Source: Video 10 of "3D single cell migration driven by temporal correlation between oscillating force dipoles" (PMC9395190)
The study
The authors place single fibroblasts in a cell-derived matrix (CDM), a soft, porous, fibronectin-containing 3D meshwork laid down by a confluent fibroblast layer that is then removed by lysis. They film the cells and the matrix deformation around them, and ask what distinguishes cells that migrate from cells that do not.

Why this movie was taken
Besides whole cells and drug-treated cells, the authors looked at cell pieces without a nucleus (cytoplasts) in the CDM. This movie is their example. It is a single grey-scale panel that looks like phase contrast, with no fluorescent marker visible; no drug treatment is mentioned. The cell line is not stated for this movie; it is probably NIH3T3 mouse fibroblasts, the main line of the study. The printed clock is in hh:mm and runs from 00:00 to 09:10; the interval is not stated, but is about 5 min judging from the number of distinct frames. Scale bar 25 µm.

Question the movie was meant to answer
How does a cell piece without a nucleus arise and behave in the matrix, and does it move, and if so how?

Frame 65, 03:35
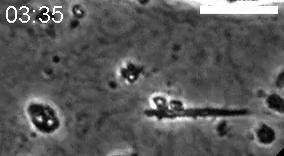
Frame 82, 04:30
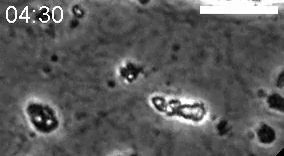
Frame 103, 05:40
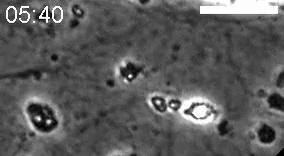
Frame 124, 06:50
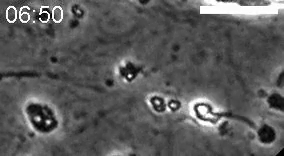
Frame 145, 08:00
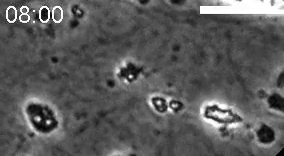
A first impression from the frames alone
A neighbouring cell's process appears to pick up a matrix-bound particle and carry it rearward. The notes describe this process only as extending and retracting. The faint particle with a bright crescent keeps its place for about five hours. At 05:15 the process tip touches it and its crescent sharpens; by 05:30 it is covered. A dense lump of similar size then sits on the process and lies progressively further back toward the cell at 05:40, 05:45 and 06:00, by several µm in total. When the process has withdrawn at 06:15 the particle is gone, and only faint smudges remain there to 09:10. Contact, rearward lump and permanent loss fit capture followed by transport on the retracting cortex, or uptake. This would be debris or matrix clearance at a process tip, or a natural bead-pulling event that reports rearward flow. That lump and particle are the same object is inference.

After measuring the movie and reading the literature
A fibroblast arm carries off a resting particle
In one event, the thin arm of a cell lying mostly outside the picture reached a 2.5-micrometre particle that had rested on the matrix for over five hours, and the particle then left its place and moved at least 6 (probably 13) micrometres back along the arm toward the cell.

This is a single event: one process, one particle, one movie. A round particle about 2.5 µm across keeps its place for 320 minutes. The tip of a process, from a cell mostly beyond the left edge, reaches it at 315-320 minutes. From then on its place empties and a dark peak leaves from exactly that point toward the cell, seen in eight successive images: 5.8 µm in 35 minutes, 0.16 µm/min.

After 350 minutes the case is weaker. Automatic linking fails at 355 minutes, and the path must be bridged by eye using a bump on the underside of the process; it then resumes at 360-370 minutes and ends in a 4.5 µm jump as the process collapses. The full 13 µm is therefore probable, not proven. Two further results count against over-confidence. Swellings of similar darkness occur on this process without the particle, and one of them moved rearward at 395-415 minutes, after the particle had gone. In favour, no such rearward chain appeared before contact.

Drag of the whole matrix is not the cause: reference debris hardly moves, and a second small particle is displaced and springs back. The faint smudges that the first reader saw afterwards are permanent matrix texture; the particle left completely.

What carried it is untested. Thin process lay beyond the lump in most images of the slow phase, so simple shortening does not explain it well, and the later bare swelling suggests the process itself has slow rearward movement. Retrograde cortical flow fits, but a separate branch or new extension beyond the lump cannot be excluded, and one image has a gap there. Uptake cannot be distinguished from carriage on the surface.

No second case was found in four other movies, only two of which could be checked, and those by eye. The paper uses this field only for the oscillating cytoplast; its figure panel, opened and enlarged, stops about 155 minutes in and leaves this event out.

The nearest opened work is beads on Swiss 3T3 lamellipodia, carried rearward with actin at 2.8 µm/min; viruses ride protrusions similarly. What is left as new is an unplaced particle held by native matrix, taken by a slender fibroblast process, more than tenfold slower. It is a sound anecdote of a known kind. Coated beads, an actin marker and intervals of seconds would decide the mechanism.

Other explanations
1. Coincidence: particle detaches and a process swelling travels back. About 12% for the start, 25-30% for the later stretch after 350 min. For: one particle-free swelling did travel rearward at 395-415 min and comparable darkness peaks occur without the particle. Against: no rearward chain before contact, trail starts at the particle position and time, no free particle seen leaving.
2. Matrix dragged by traction. About 3%. Against: debris moves under 1 px, the nearby dot returns, site texture stays, particle does not return.
3. Process shortening is the carrier (a rival to flow, not to capture). Likely for the 375-min jump; about 35% for the slow phase, as the distal part may be new extension or a separate branch, and the 360-min image has a gap beyond the lump.
4. Drift, focus or splice artefact. Under 1%.

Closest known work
Nearest opened: PMC5299216 (passages): poly-lysine beads put on the lamellipodial edge of Swiss 3T3 fibroblasts move rearward at 46.6 nm/s (2.8 µm/min) with actin. Same: rearward cargo on a 3T3 fibroblast. Left as new: an unplaced, matrix-held particle, a slender process in cell-derived matrix, and about 15-20 times slower.
PMC2518865 (opened passages): HPV moves along HeLa protrusions at 2.2 µm/min with retrograde flow. Differs: 55 nm virus, faster.
PMC6689027 (opened passages): filopodia hold and pull trapped fibronectin beads through myosin IIA.
PMC3791455 (abstract start only, not opened): macrophages detach surface-bound E. coli. Same: detaching a bound micrometre object; differs: professional phagocyte.
PMC5712531 (abstract start only): fibroblasts and other non-professional phagocytes engulf apoptotic cells.
PMC11637276 (abstract start only): matrix uptake by carcinoma cells.

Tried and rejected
Residual smudges as leftover fragment: rejected, fixed texture. Underside-bump and darkest-window tracking: unreliable, jumped to other parts of the process, e.g. 21 px at 335 min; replaced by peak linking, which holds for 315-350 min and fails at 355. Lump darkness as a signature of the particle: weak, since swellings without it overlap in value. Matrix strain: rejected. Template matches of the small dot and of the large body before 80 min were poor and not used. Repeats elsewhere: none by eye, a weak negative.

